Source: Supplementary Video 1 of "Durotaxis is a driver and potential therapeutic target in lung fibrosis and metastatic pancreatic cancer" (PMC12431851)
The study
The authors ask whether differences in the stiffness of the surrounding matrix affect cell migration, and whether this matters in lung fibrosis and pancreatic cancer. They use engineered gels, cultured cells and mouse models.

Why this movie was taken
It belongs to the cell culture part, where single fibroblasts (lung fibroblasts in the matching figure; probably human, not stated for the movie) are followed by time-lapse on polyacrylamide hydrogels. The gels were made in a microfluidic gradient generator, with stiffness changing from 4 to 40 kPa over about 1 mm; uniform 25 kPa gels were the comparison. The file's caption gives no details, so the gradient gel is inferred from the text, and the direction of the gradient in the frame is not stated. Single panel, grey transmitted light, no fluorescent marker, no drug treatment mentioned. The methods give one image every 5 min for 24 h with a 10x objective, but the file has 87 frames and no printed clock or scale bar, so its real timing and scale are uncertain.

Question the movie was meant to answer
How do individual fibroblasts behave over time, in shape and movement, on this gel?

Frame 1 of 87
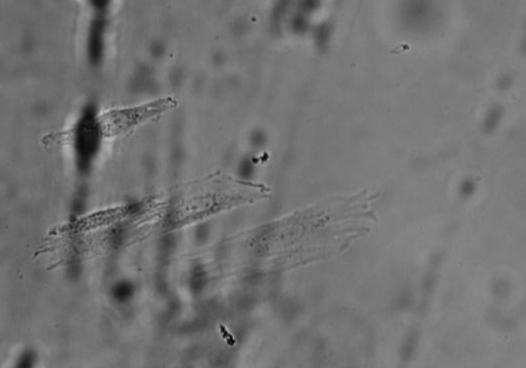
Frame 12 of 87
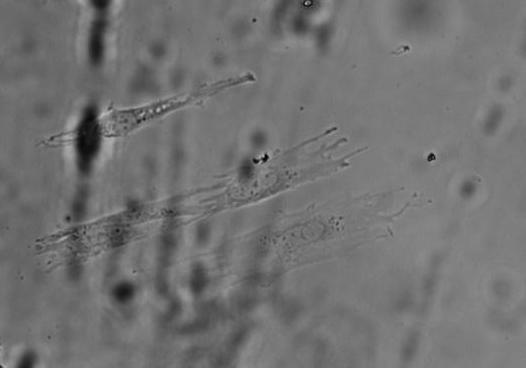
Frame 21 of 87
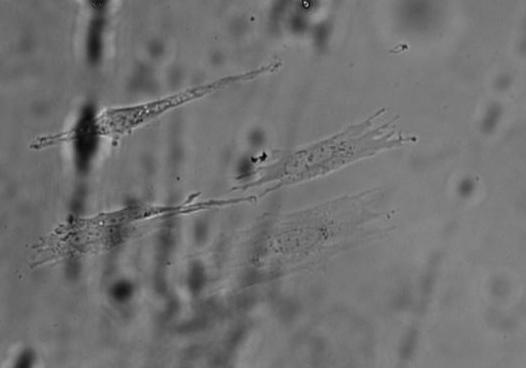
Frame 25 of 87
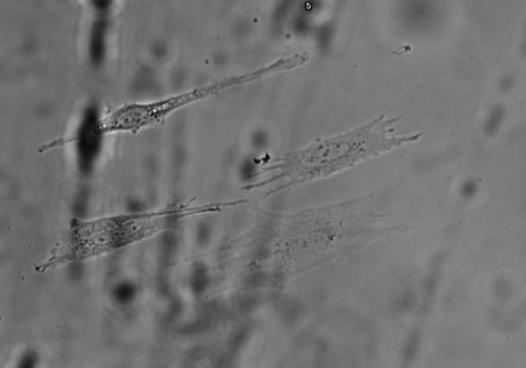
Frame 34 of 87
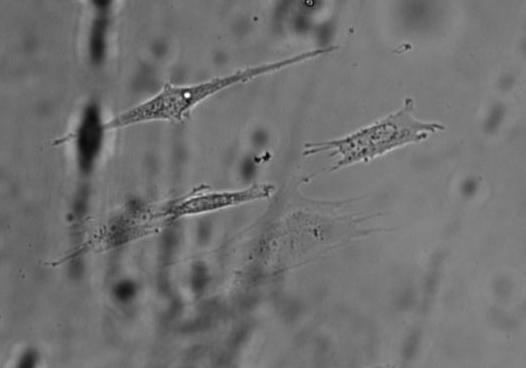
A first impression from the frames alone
Daughters travel several-fold faster than their mother, partly over the same ground. Seen: the mother's cell body advances only slowly from frame 1 to 45, whereas the front daughter (about 57-66) and the rear daughter (about 77-87) cover several times more distance per frame. The rear daughter's fast run begins over gel its mother's body had crossed slowly. Same lineage and same place but very different speed argues against local stiffness alone setting speed. Inference: smaller size, fewer mature adhesions after mitosis, cell-cycle stage or a conditioned track could release a motile state. The rear daughter was slow before about frame 69, so division alone is not a sufficient trigger.

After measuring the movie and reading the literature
Newly divided fibroblasts outrun their mother cell
In the one division filmed, both daughters of a slow fibroblast crawled about four to six times faster than it had, one of them over some of the same gel, but two of four other cells that were not seen to divide also made short fast runs, so division is a likely but untested cause.

One upper fibroblast in this movie divides, and both of its daughters (2 of 2) then move faster than it did. After removing 2 px of stage jitter, the mother's body was almost still in frames 1-22, then advanced at 2.8 px/frame; her best ten-frame stretch was 4.2. She furrowed at 50 and the halves parted at 56. The front daughter's trailing edge moved at 10.7 px/frame. The rear daughter made 12 px/frame in 71-79 and 17.5 in 77-87. Ground that took the mother's body about 45 frames took the rear daughter about seven, although most of its fastest run lies further on.

The missing tests come first. There is no clock, no second movie, no cell-cycle or adhesion marker, and only one lineage. The comparison that could be run, with the four other cells, came out partly against a division-specific cause. Two of four made short runs at about 13-14 px/frame without being seen to divide. They kept this up for five or six frames, against 16-17 for the daughters. The leading neighbour normally moves at about 6 px/frame, twice the mother's pace, so the mother is a slow baseline.

The reader's account needs one correction. The rear daughter was not slow until 69: it ran backward at about 12 px/frame straight after separation, paused at 62-70, then reversed. This weakens the claim that division was not a sufficient trigger.

Unequal frame intervals are unlikely, because one sister rests while the other runs and because the undivided bursts come early. They are not excluded: texture correlation in a still cell fell gradually through the file.

The best explanation, at about 55%, is the known burst of movement after mitosis. Newborn dermal mesenchymal cells separate fast, often pause, then migrate fast and persistently (PMC10553821), and NIH 3T3 fibroblasts are fastest in G1 (PMC8648726). Ordinary run-and-rest variation is the main rival, at about 30%. A conditioned track is not needed, since the front daughter keeps its pace past the mother's furthest reach.

The speeds and positions are seen; the cause is untested. The source paper uses the movie to illustrate tracking and plots directions only; Fig. 2 and the readable supplements show no lineage analysis. What is left as new is a single lineage on a probable gradient gel. Many lineages aligned to division, with timestamps and undivided controls, would decide it.

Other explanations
1. Ordinary run-and-rest variation, with a mother held by her long rear process (about 30%). For: 2 of 4 undivided cells made runs of about 13-14 px/frame when a rear came loose; mother almost still in 1-22. Against: the daughters' runs last about three times longer and both start at separation.
2. Longer frame intervals late in the file (about 7%). For: no clock, gradual fall in texture correlation. Against: one sister pauses while the other runs; undivided bursts occur early (31-37), not only late; a late lower cell is only about 7 px/frame (77-87), near the neighbour's early 6.
3. Elastic recoil after abscission: probably the first jump at 55-56 (about 33 px); cannot drive 10 or more frames.
4. Conditioned track or inherited front process: possible contributor. For: process kept through mitosis, same line. Against: front daughter keeps its pace past the mother's furthest tip (~347). Not testable for the rear daughter.
5. Local stiffness alone: gradient direction unknown; different speeds at the same place, and one daughter moving both ways, speak against it.
6. Stage drift: excluded.

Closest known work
Nearest: PMC10553821 (Riddell 2023, opened in passages): newborn dermal mesenchymal cells separate fast at cytokinesis, often pause, then migrate fast and persistently for 180 min; mothers and non-dividing cells are slower; stretch speeds up daughters only; some cells keep processes and migrate along their tracks. Same: the whole sequence. Differs: embryonic skin, population data. Left as new: only one lineage on a probable stiffness-gradient gel with a matched-position comparison.
PMC8648726 (opened): NIH 3T3 fibroblasts fastest in G1. Differs: not mother against daughter on one path.
PMC7619237 (opened in passages): elongated motile cells keep their shape through mitosis and give unequal daughters. Differs: endothelial and neural crest, fate and size rather than speed.
PMC8257581 (abstract only): cells guided by memory of earlier paths; not about division.

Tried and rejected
Template tracking of the lower cells locked onto the static background (neighbour apparently still while visibly moving), so it was rejected and those cells were read by eye from the strips. The same weakness could affect patch correlation of the mother in 1-22, so that was checked by eye. The earlier neighbour mask speed (5.4 px/frame) is cut by the mask edge before 34 and by the frame after 49; it hid the burst at 31-37. The automatic bright-vacuole tracker jumped after frame 44 and was not used. Front-daughter centroid after 63 is clipped, so its trailing edge was used. Texture decorrelation did not settle the timing. No conversion to micrometres or minutes.

